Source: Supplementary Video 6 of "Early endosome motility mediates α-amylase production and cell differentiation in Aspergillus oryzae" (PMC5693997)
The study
The authors label organelles in living hyphae and compare a control strain with a strain lacking Aohok1, which encodes a putative linker between early endosomes and motor proteins, to test what early endosome motility does in the cell.

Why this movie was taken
It is the control-strain (Aohok1 intact) movie for peroxisome behaviour; a separate movie shows the disruptant. Peroxisomes are labelled with EGFP-PTS1, shown as white signal on black. Single panel, one fluorescence channel, no drug treatment described. Cells were grown from conidia at 30 °C for around 20 h in a glass-base dish and imaged on a Leica SP8 microscope with a 100× objective. The printed clock runs from 0 to 9.96 s over 84 frames, about 0.12 s apart. Scale bar 25 µm. Neither caption nor labels say which end of the field is nearer the hyphal tip.

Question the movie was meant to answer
How are peroxisomes distributed along a control hypha, and do they change position over several seconds, and if so how?

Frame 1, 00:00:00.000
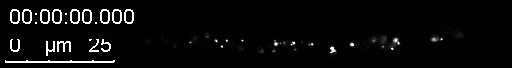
This is a single living hypha of Aspergillus oryzae, a tube of cytoplasm so long that diffusion alone would be slow to spread its organelles. EGFP-PTS1 carries a peroxisomal targeting signal, so import machinery pulls it into the peroxisome matrix, where enzymes oxidise fatty acids and break down hydrogen peroxide. In related fungi such as Aspergillus nidulans and Ustilago, kinesin-3 and dynein carry early endosomes both ways along microtubules, with Hook proteins as the linker, and peroxisomes can hitchhike on them. Here Aohok1 is intact, so that link should work. The movie asks whether peroxisomes in this control move over ten seconds, and whether any movement is local jitter or directed runs of micrometres.

At the start, peroxisomes are spread along roughly 70 µm of hypha as separate puncta, with some close groups, one especially bright cluster and sparser stretches between. The cytosol is nearly dark, so import appears efficient. The bright cluster could be several touching peroxisomes or a larger one; fainter, blurred spots probably lie out of focus, so gaps need not be empty. One frame cannot reveal motion, and the hyphal tip is not identified, so any run can't yet be called tipward or rearward.

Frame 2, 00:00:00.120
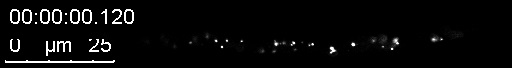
The peroxisomes hold essentially the same arrangement over this 0.12 s. The bright cluster, the close groups and the isolated puncta can all be matched one to one, and most differ in position by less than 0.05 µm. The strong single peroxisome beside the bright cluster shifts most, by about 0.27 µm away from the cluster, and a small isolated peroxisome at the edge of the sparse stretch shifts about 0.15 µm, but one step cannot tell a run from a local jump.

So the stillness of the rest doesn't argue against motor transport. In related fungi, early endosomes run at about 2–3 µm/s, so a hitchhiking peroxisome would cover only about 0.2–0.4 µm in this time, close to the resolution limit. The interval does show that sampling is fast enough to keep track of individual peroxisomes. A true microtubule-based run should appear as small steps adding up in one direction over many frames, whereas a tethered or freely jiggling peroxisome should hover around one place.

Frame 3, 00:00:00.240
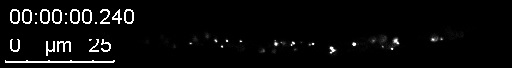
Two peroxisomes have begun to shift while the rest hold their places. The strong single peroxisome beside the bright cluster has now moved nearly 0.5 µm away from the cluster in two similar steps, and the small isolated peroxisome at the edge of the sparse stretch has moved about 0.35 µm, away from the cluster and toward the nearby trio of puncta. The two go opposite ways, and most clear puncta in focus stay within about 0.1 µm of their starting places, so neither drift nor flow of the whole cytoplasm explains this.

A peroxisome running steadily at 2–3 µm/s would have covered roughly 0.5–0.7 µm in this quarter second, so the strong single peroxisome has kept about the pace of a slow endosome and the small one is slower. Both shifts are still short enough to be a brief tug or a jump within crowded cytoplasm. Most others are probably tethered or only jiggling. That fits other filamentous fungi, where only about 5% of peroxisomes undergo rapid directed transport and the rest move diffusively (PMC5176036).

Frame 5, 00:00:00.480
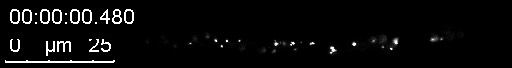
Most peroxisomes stay in place through nearly half a second. The bright cluster and the groups further along keep their spacing, and the strong single peroxisome has stopped about 0.5 µm from where it began, so its early shift was a short hop and not the start of a run. A peroxisome running steadily at 2–3 µm/s since the start would by now have covered about 1–1.5 µm, and none of the bright ones has.

The small isolated peroxisome, at the edge of the sparse stretch, behaves differently. It has moved about 0.65 µm since the start, toward the nearby trio of puncta and away from the bright cluster, and all four of its steps go the same way. Its brightness stays about level, so a change of focus is an unlikely explanation. Thermal jiggling would be expected to turn back at some point, so a slow motor-driven run at about 1.4 µm/s is becoming more likely, though further steps are needed to separate these.

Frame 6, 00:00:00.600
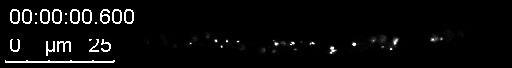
The small isolated peroxisome beside the trio keeps going in the same direction, toward the trio and away from the bright cluster, by about 0.3 µm in the last 0.12 s. It has now covered about 1 µm in 0.6 s, with every step the same way and no loss of brightness. Jiggling could hardly produce that, so this is probably a directed run. It averages about 1.6 µm/s and its latest step is close to 2.7 µm/s. The average is like that of peroxisomes on long runs in Aspergillus nidulans, about 1.7 µm/s (PMC9882315). EGFP-PTS1 cannot show whether an endosome is pulling it.

The trio itself, the bright cluster and its strong single neighbour keep their positions. Bulk cytoplasmic flow or hyphal drift would probably have carried these neighbours too, so the motion is specific to this one peroxisome, while most remain locally confined.

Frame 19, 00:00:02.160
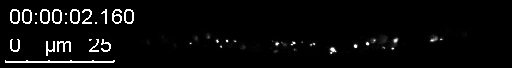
A second, faster peroxisome run is now under way. A bright punctum slips along the edge of the large elongated spot in the far group, separates from it by about 0.84 s, and travels past fainter members of that group toward the strong single peroxisome and the bright cluster. It covers about 6 µm in 1.4 s with all its steps the same way, a steady 4 µm/s or so, somewhat above the endosome speeds I quoted.

Stationary neighbours rule out bulk flow, so a motor on a microtubule is likely. Kinesin or dynein, and hitchhiking or direct attachment, remain open because microtubule polarity, hyphal tip and endosomes aren't shown.

The small peroxisome by the trio completed a real run: it speeded up to nearly 3 µm/s and had gone about 2.3 µm by 1.08 s, stopping just short of the trio. It then crept back about 0.6 µm over the next 0.7 s and settled. Both runs went the same way along the hypha, and both involved single peroxisomes while most others stayed confined.

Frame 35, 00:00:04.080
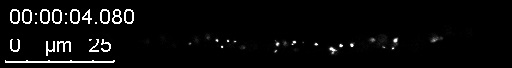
The running peroxisome passes its neighbour. It reaches the strong single peroxisome at about 2.5 s, overlaps it for roughly 0.7 s while slowing to about 3 µm/s, and emerges on the cluster side by 3.36 s. The one that emerges ahead is the dimmer, smaller of the two, as the runner was before contact, so it most probably went past and did not stop and hand over its motion. It then covers another 1.6 µm toward the bright cluster in the last 0.6 s, with steps rising from about 2 to 4 µm/s. During the overlap the strong single peroxisome shifts about 0.8 µm the same way, as if pushed or briefly dragged, and then only creeps about 0.3 µm more.

On the other side of the bright cluster, a close pair now appears as one spot, perhaps overlapping, which advances about 0.6 µm toward the cluster at roughly 1 µm/s. That is opposite to the first runs, so bulk flow explains neither well. Bidirectional microtubule transport would fit, but this shift is still short. Most other peroxisomes remain confined.

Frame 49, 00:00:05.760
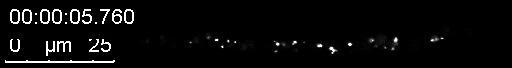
The running peroxisome crosses the bright cluster without stopping. It slides over one side of the cluster between about 4.4 and 5.0 s, emerges on the far side and reaches the close pair by 5.64 s, covering about 4.5 µm since 4.08 s at close to 3 µm/s. Its brightness is the same on both sides, so it is very probably one organelle, although an exchange with a cluster member during the closest overlap can't be excluded. From the far group to the pair it has gone about 17 µm in 5 s, having passed the strong single peroxisome and the cluster, so neither crowding nor contact with other peroxisomes stopped it. It then comes to rest against the pair and can't be resolved from it.

The close pair advanced about 0.5 µm further toward the cluster by 4.4 s, making about 1.2 µm in a second, then held still. It has also turned, so its two members now lie across the hypha. That slower shift runs opposite to the runner, which supports movement in both directions. Other peroxisomes stay largely confined. EGFP-PTS1 can't show whether the runner's arrival means tethering, fusion or mere proximity.

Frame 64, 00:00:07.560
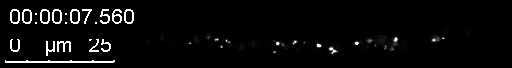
The strong single peroxisome now makes a run of its own, the other way along the hypha. It moves about 1.5 µm toward the far group, opposite to the first runner: it starts slowly, covers about 1 µm between 6.72 and 7.32 s at roughly 1.7 µm/s, then nearly stops by 7.44 s. The cluster and most other peroxisomes hold position, so bulk flow is unlikely. The speed is slower than the first runner's but is like that of running peroxisomes in Aspergillus nidulans (PMC9882315), so a short motor-driven run fits, though drag by an unseen moving structure could look the same.

The small peroxisome by the trio also sets off again. It covers about 1.5 µm in 0.7 s, at 2 µm/s or so, in its original direction, and by 6.4 s lies against the nearest trio member, where the two stay distinguishable as a lopsided double spot. Contact therefore need not mean fusion. Peroxisomes are thus moving both ways along the hypha within the same two seconds. The runner stays beside the close pair. A very faint, blurred spot also shifts slowly through the sparse stretch toward the far group, probably a peroxisome out of focus.

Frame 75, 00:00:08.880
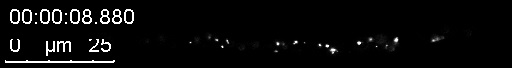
A peroxisome now travels back toward the bright cluster, opposite to the first run. The single bright spot where the runner met the close pair splits: one part stays nearly in place, while the other moves about 1.4 µm toward the cluster in 0.6 s. It averages about 2.3 µm/s, peaks near 3 µm/s and slows to about 1.2 µm from the cluster. This is the strongest evidence so far for fast transport in both directions, probably by kinesin and dynein on microtubules. The one that leaves is about as bright as the runner was and clearly brighter than what stays behind, so it is probably the runner returning after almost three seconds at rest, although overlap hides the moment of parting. Separation argues against stable fusion there, although fission isn't excluded.

The strong single peroxisome creeps another 0.6 µm toward the far group over 1.3 s, more like drag or relaxation than its earlier run. Beside the trio's nearest member, the small peroxisome can still be told apart from time to time, supporting close contact without merging. Most other peroxisomes remain confined.

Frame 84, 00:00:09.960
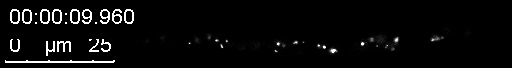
The runner near the bright cluster reverses direction in view. It closes another 0.9 µm or so toward the cluster by 9.36 s, hovers beside it for about 0.3 s without merging, then returns about 1.6 µm toward the close pair by 9.96 s, accelerating to roughly 4 µm/s. The peroxisome it left behind at the pair and the cluster barely move, so bulk flow can't explain this. One peroxisome switching direction fits opposing motors, probably kinesin and dynein, acting on it or on an attached endosome.

Beside the trio, the small peroxisome separates from the member it was touching and moves in about 0.7 s, away from the cluster, until it touches the next one. The first member is rounder again, so that contact was temporary and not stable fusion. The strong single peroxisome keeps creeping toward the far group, about 0.8 µm more.

Across ten seconds, then, most peroxisomes stay confined while a few run in both directions, one of them for about 17 µm and others for only one or two. Whether these runs depend on Aohok1 requires the disruptant.

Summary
EGFP-PTS1 marks the peroxisome matrix in one living hypha. Peroxisomes lie scattered along about 70 µm, singly and in groups, and the dark cytosol suggests efficient import. Most stay locally confined for the whole ten seconds, while a few run. A small peroxisome runs about 2.3 µm toward the trio in the first second, rests, then covers 1.5 µm more by 6.4 s. A second leaves the far group at about 0.8 s at roughly 4 µm/s, passes the strong single peroxisome, crosses the bright cluster at about 4.4–5.0 s and stops against the close pair by 5.64 s, about 17 µm in 5 s. After about 8.2 s a peroxisome as bright as this runner, probably the same one, leaves the pair toward the cluster, hovers near 9.4 s, then turns back. The strong single peroxisome moves toward the far group from about 6 s, at up to 1.7 µm/s, and then creeps. Stationary neighbours rule out bulk flow as the main cause of the runs. Kinesin and dynein on microtubules, perhaps through early endosomes, probably power them, as in related fungi, but neither motors nor endosomes are labelled.

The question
The movie clearly answers the descriptive question for this hypha. Peroxisomes are distributed unevenly along its length, and the overall pattern persists from 0 to 9.96 s. A minority change position by intermittent runs, in both directions, mostly of 1–2.5 µm but in one case about 17 µm. The frames around 2.16 s show the clearest run, those from 4.08 to 5.76 s show the crossing of the cluster, and 8.88–9.96 s shows return and reversal. This fits other filamentous fungi, where only about 5% of peroxisomes undergo rapid directed transport (PMC5176036). Mechanism is answered only partly: tipward direction, motor identity and hitchhiking can't be judged here. The companion movie of the Aohok1 disruptant, also ten seconds long, shows no comparable runs and a large cluster at the hyphal tip. That supports a role for Aohok1, but it is one hypha against one. Some identities are uncertain at contacts.

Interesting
1. The runner near the bright cluster reverses after hovering for about 0.3 s. Opposing motors may share one cargo or endosome. I am confident of the reversal, but not of the cause. Two-colour imaging with an early endosome marker, plus kinesin-3 and dynein mutants, would test it.

2. The long-distance runner passes one peroxisome, crosses a cluster and yet stops at a pair, while the small peroxisome moves from one trio member to the next. Contact alone therefore doesn't stop a run, and stopping places might be tethering sites, microtubule ends or chance. My confidence that these are special sites is low. Stop positions could be compared with simulated random stops, and photoactivating the matrix of one peroxisome would show whether contents mix.

3. The strong single peroxisome shifts about 0.8 µm with the runner while the two overlap, and later moves back the other way, first at up to 1.7 µm/s and then by creeping at below 1 µm/s. This might be drag, actin-based movement or interrupted motor transport. The shifts are certain, their cause is not. Tracking many peroxisomes with microtubules or actin separately depolymerised would help.

